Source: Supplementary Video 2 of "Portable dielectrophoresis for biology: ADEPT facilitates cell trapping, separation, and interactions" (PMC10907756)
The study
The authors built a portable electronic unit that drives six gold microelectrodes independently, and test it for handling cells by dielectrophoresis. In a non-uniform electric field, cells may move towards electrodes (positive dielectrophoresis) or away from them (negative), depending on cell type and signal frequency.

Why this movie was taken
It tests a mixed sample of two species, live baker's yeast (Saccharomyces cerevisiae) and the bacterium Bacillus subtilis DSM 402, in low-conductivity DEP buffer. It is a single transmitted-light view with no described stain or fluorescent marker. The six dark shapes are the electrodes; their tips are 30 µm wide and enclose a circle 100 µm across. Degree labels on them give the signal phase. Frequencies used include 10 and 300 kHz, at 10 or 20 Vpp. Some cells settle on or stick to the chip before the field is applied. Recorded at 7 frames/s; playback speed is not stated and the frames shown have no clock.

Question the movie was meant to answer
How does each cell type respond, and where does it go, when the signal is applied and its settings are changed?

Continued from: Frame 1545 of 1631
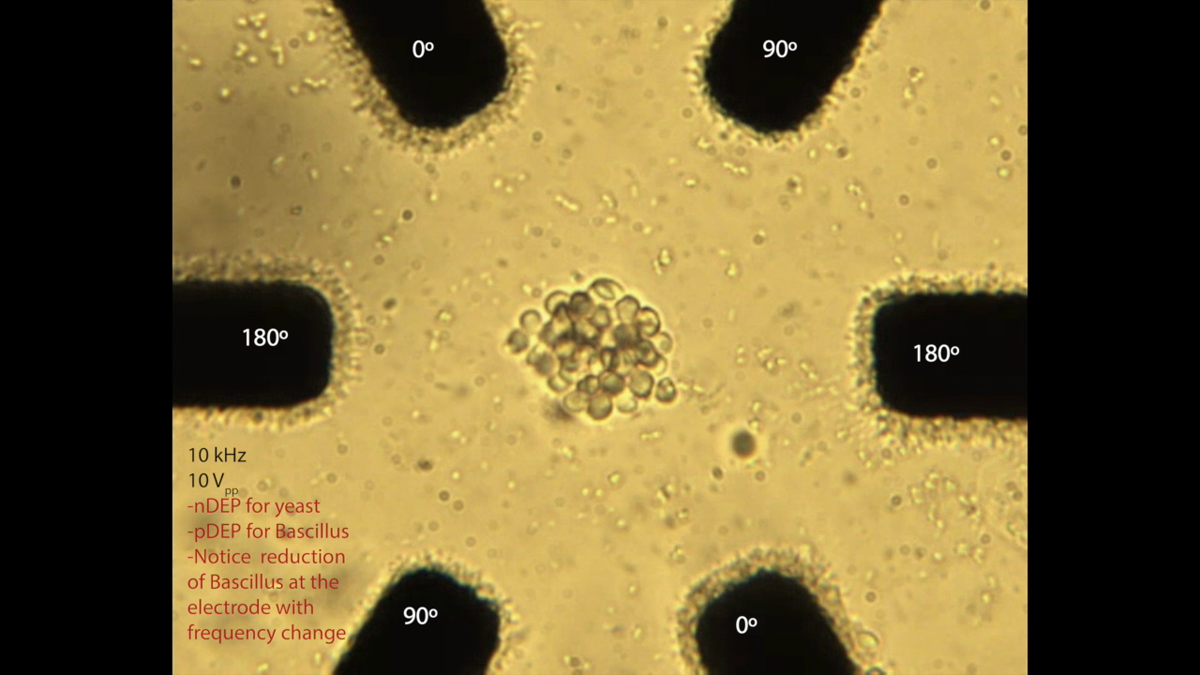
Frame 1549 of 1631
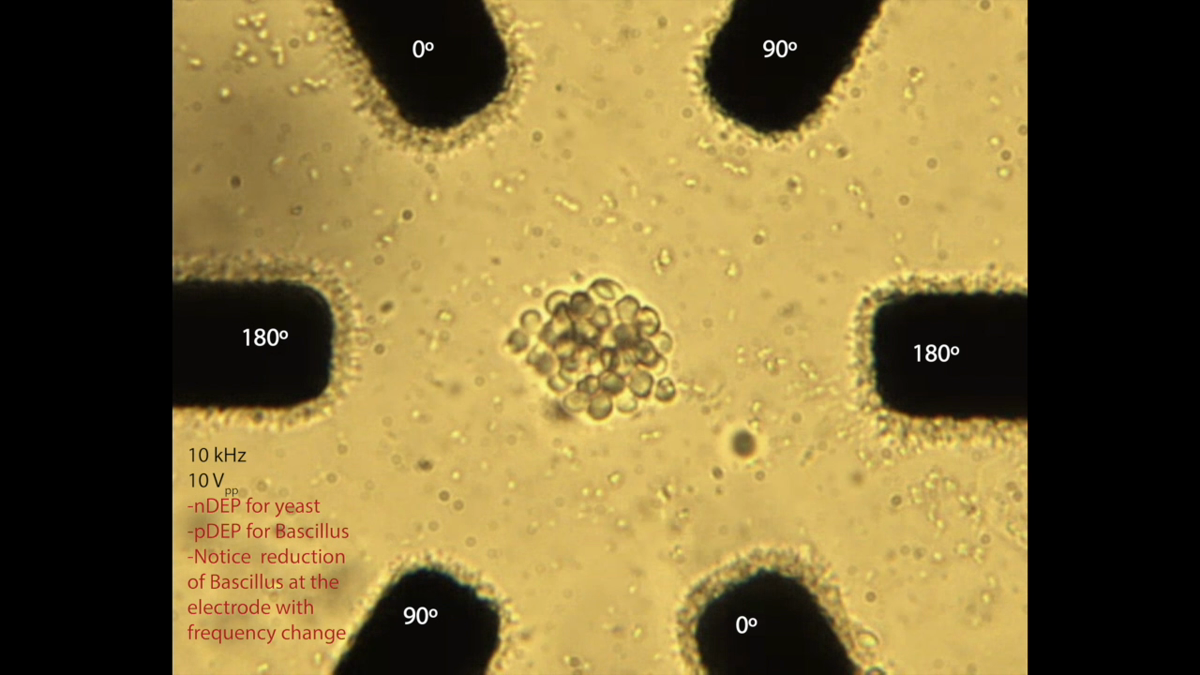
The yeast pile stays in mechanical balance over these four frames: its cells keep their order, and the newcomer at the lower-right rim remains seated with no clear further inward step. This fits repulsion that is nearly spent at the field minimum, with contact between neighbours supporting the cells. The pile does not turn either; since a lone yeast spun freely at the same labelled 10 kHz, 10 Vpp earlier, crowding and contact with the chip may hide any remaining torque.

The third yeast beyond that rim no longer creeps outward and holds its place, still dark and blurred. It may be at the turning point of the sink-then-return route, where outward flow and inward repulsion cancel, but it has neither come into focus nor started back, and so short a pause could equally be a lull in the flow. The shadow at the pile's lower-left underside also persists without joining.

The shortened *B. subtilis* fringe and adhered rods do not visibly change, so no further loss from the electrodes is evident.

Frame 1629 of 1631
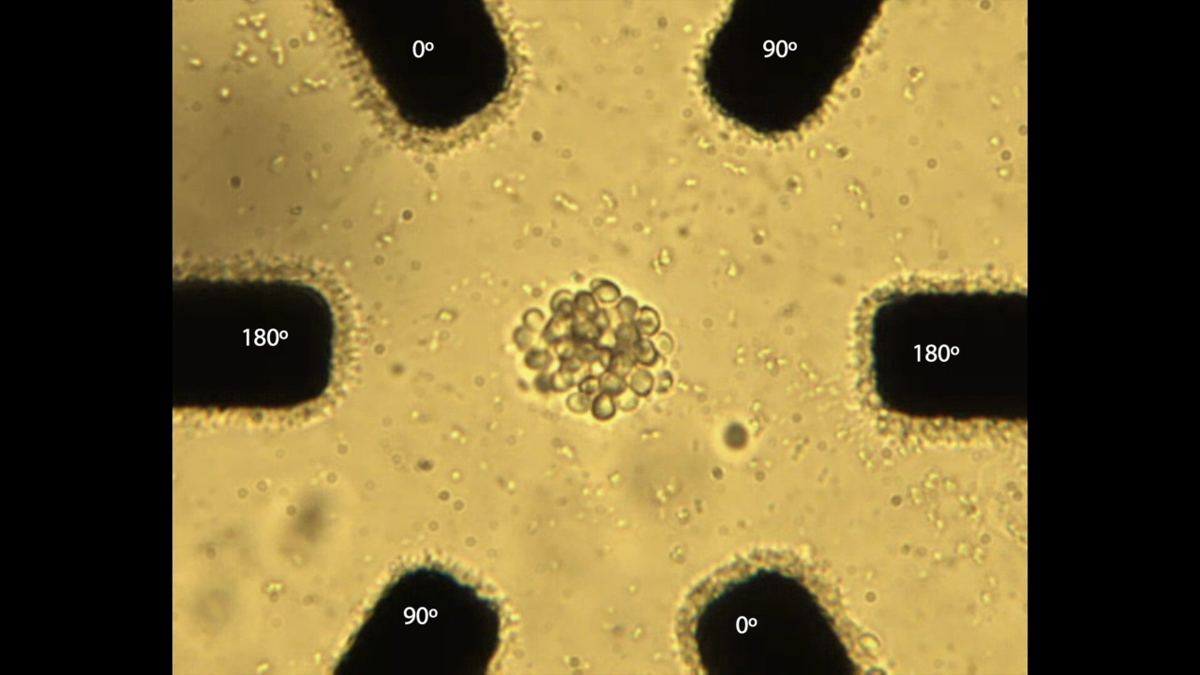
The low-frequency trap is still sorting by height, and the third yeast beyond the lower-right rim has turned back. It holds nearly still until about frame 1589, then moves inward by less than half a cell length, with phase labels still showing. This supports the outward-then-inward route, but the cell stays dark and blurred, so its return does not show that sinking comes first.

The shadow under the pile's lower left proves to be a yeast: it creeps up the rim, partly sharpens and sits against the outer cells. The pile draws in slightly and its uppermost cell tips, so contacts remain loose.

Between the pile and the left electrode, a small dark body, bacterium-sized, travels outward by about three yeast lengths from roughly frame 1589. It is one of many such bodies moving mostly outward at this setting. If they are *B. subtilis*, this fits attraction, though outward flow could carry them. The fringe and adhered rods do not clearly change, while blurred shadows, probably high yeast, still drift outside the trap.

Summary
Yeast and *B. subtilis* sort oppositely: repelled yeast collect at the central field minimum, while bacteria accumulate at the electrodes, where the field is strongest. Times assume playback at 7 frames/s. Before about 7 s, flow carries suspended yeast in mixed directions. At about 7.3 s (frames 49–52) phase labels appear and yeast rush inward. The central group of about five reaches some twenty by 13 s, then recruits more slowly, taking in a ready-made string (from about 67 s) and a whole clump by about 113 s. Its cells stay mobile, a lone yeast beside it spins steadily one way, and the bacterial fringe thickens.

Around 130 s, as the label changes to 300 kHz, 20 Vpp, yeast circle as a blurred halo yet remain confined. The swirl slows at about 134 s, before the label falls to 10 Vpp, but the pile keeps turning anticlockwise, small bodies circle with it, and the fringe lengthens into bristles. Near 164 s (frames 1144–1147), about 3 s after the label returns to 10 kHz, circulation stops; the bristles shorten over the next 3 s. The yeast then pack into a rounder, more ordered pile while small, probably bacterial, bodies move outward past it.

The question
The movie answers this largely. For yeast the answer is clear: they move inward at field onset (frames 49–65), accumulate centrally at 10 kHz (65–909), circulate without escaping at 300 kHz (913–1144), and settle when circulation stops (1147–1629).

For *B. subtilis* it is less direct: the fringe grows at 10 kHz (65–597) and at 300 kHz (913–1144), then partly shortens (1147–1165). About nine in ten small moving bodies travel outward after the return to 10 kHz, but at 300 kHz they circle instead, and their capture at the electrodes is not resolved. Separation is incomplete, since adhered rods stay between the electrodes and high yeast drift outside the trap. Frequency and voltage changed together at the start of the 300 kHz phase, but at a labelled 10 Vpp the pile turns about 8° per three frames at 300 kHz and at most about 1° at 10 kHz, so the swirl depends on frequency.

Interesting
1. Yeast stay central at 300 kHz, where intact cells in dilute buffer often become attracted to electrodes, while two yeast beside an electrode creep toward its tip and are pushed back at 10 kHz. Leaky membranes, buffer conductivity or inward swirling could hold the pile. The retention is certain, the cause is not. Viability staining, a frequency sweep at fixed voltage and tracer beads would separate these.

2. What turns the yeast is open. The labels here (0°, 90°, 180°) would give a field with a rotating part, but the authors' revised version of the recording labels only 0° and 180°. The spin and its sense at 10 Vpp are well supported; cell torque versus fluid swirl is a guess, though the circling small bodies favour fluid. Reversing the phase order, with beads present, would test it.

3. Part of the *B. subtilis* fringe survives the return to 10 kHz, and a fine fringe preceded the field. Wall adhesion may follow capture, or weaker attraction may hold the remainder. I am fairly sure of the partial loss. Switching the field off, then rinsing, would show which rods are stuck; labelled bacteria would distinguish release from chain collapse.

4. Late yeast drift outward while dark and blurred, and several later move in, two after sharpening (1329–1533). They may sink from an outward current into a layer where repulsion dominates. The route is moderately certain, its cause a guess, and the third returned still blurred. Three-dimensional tracking of yeast alongside tracer beads would test it.

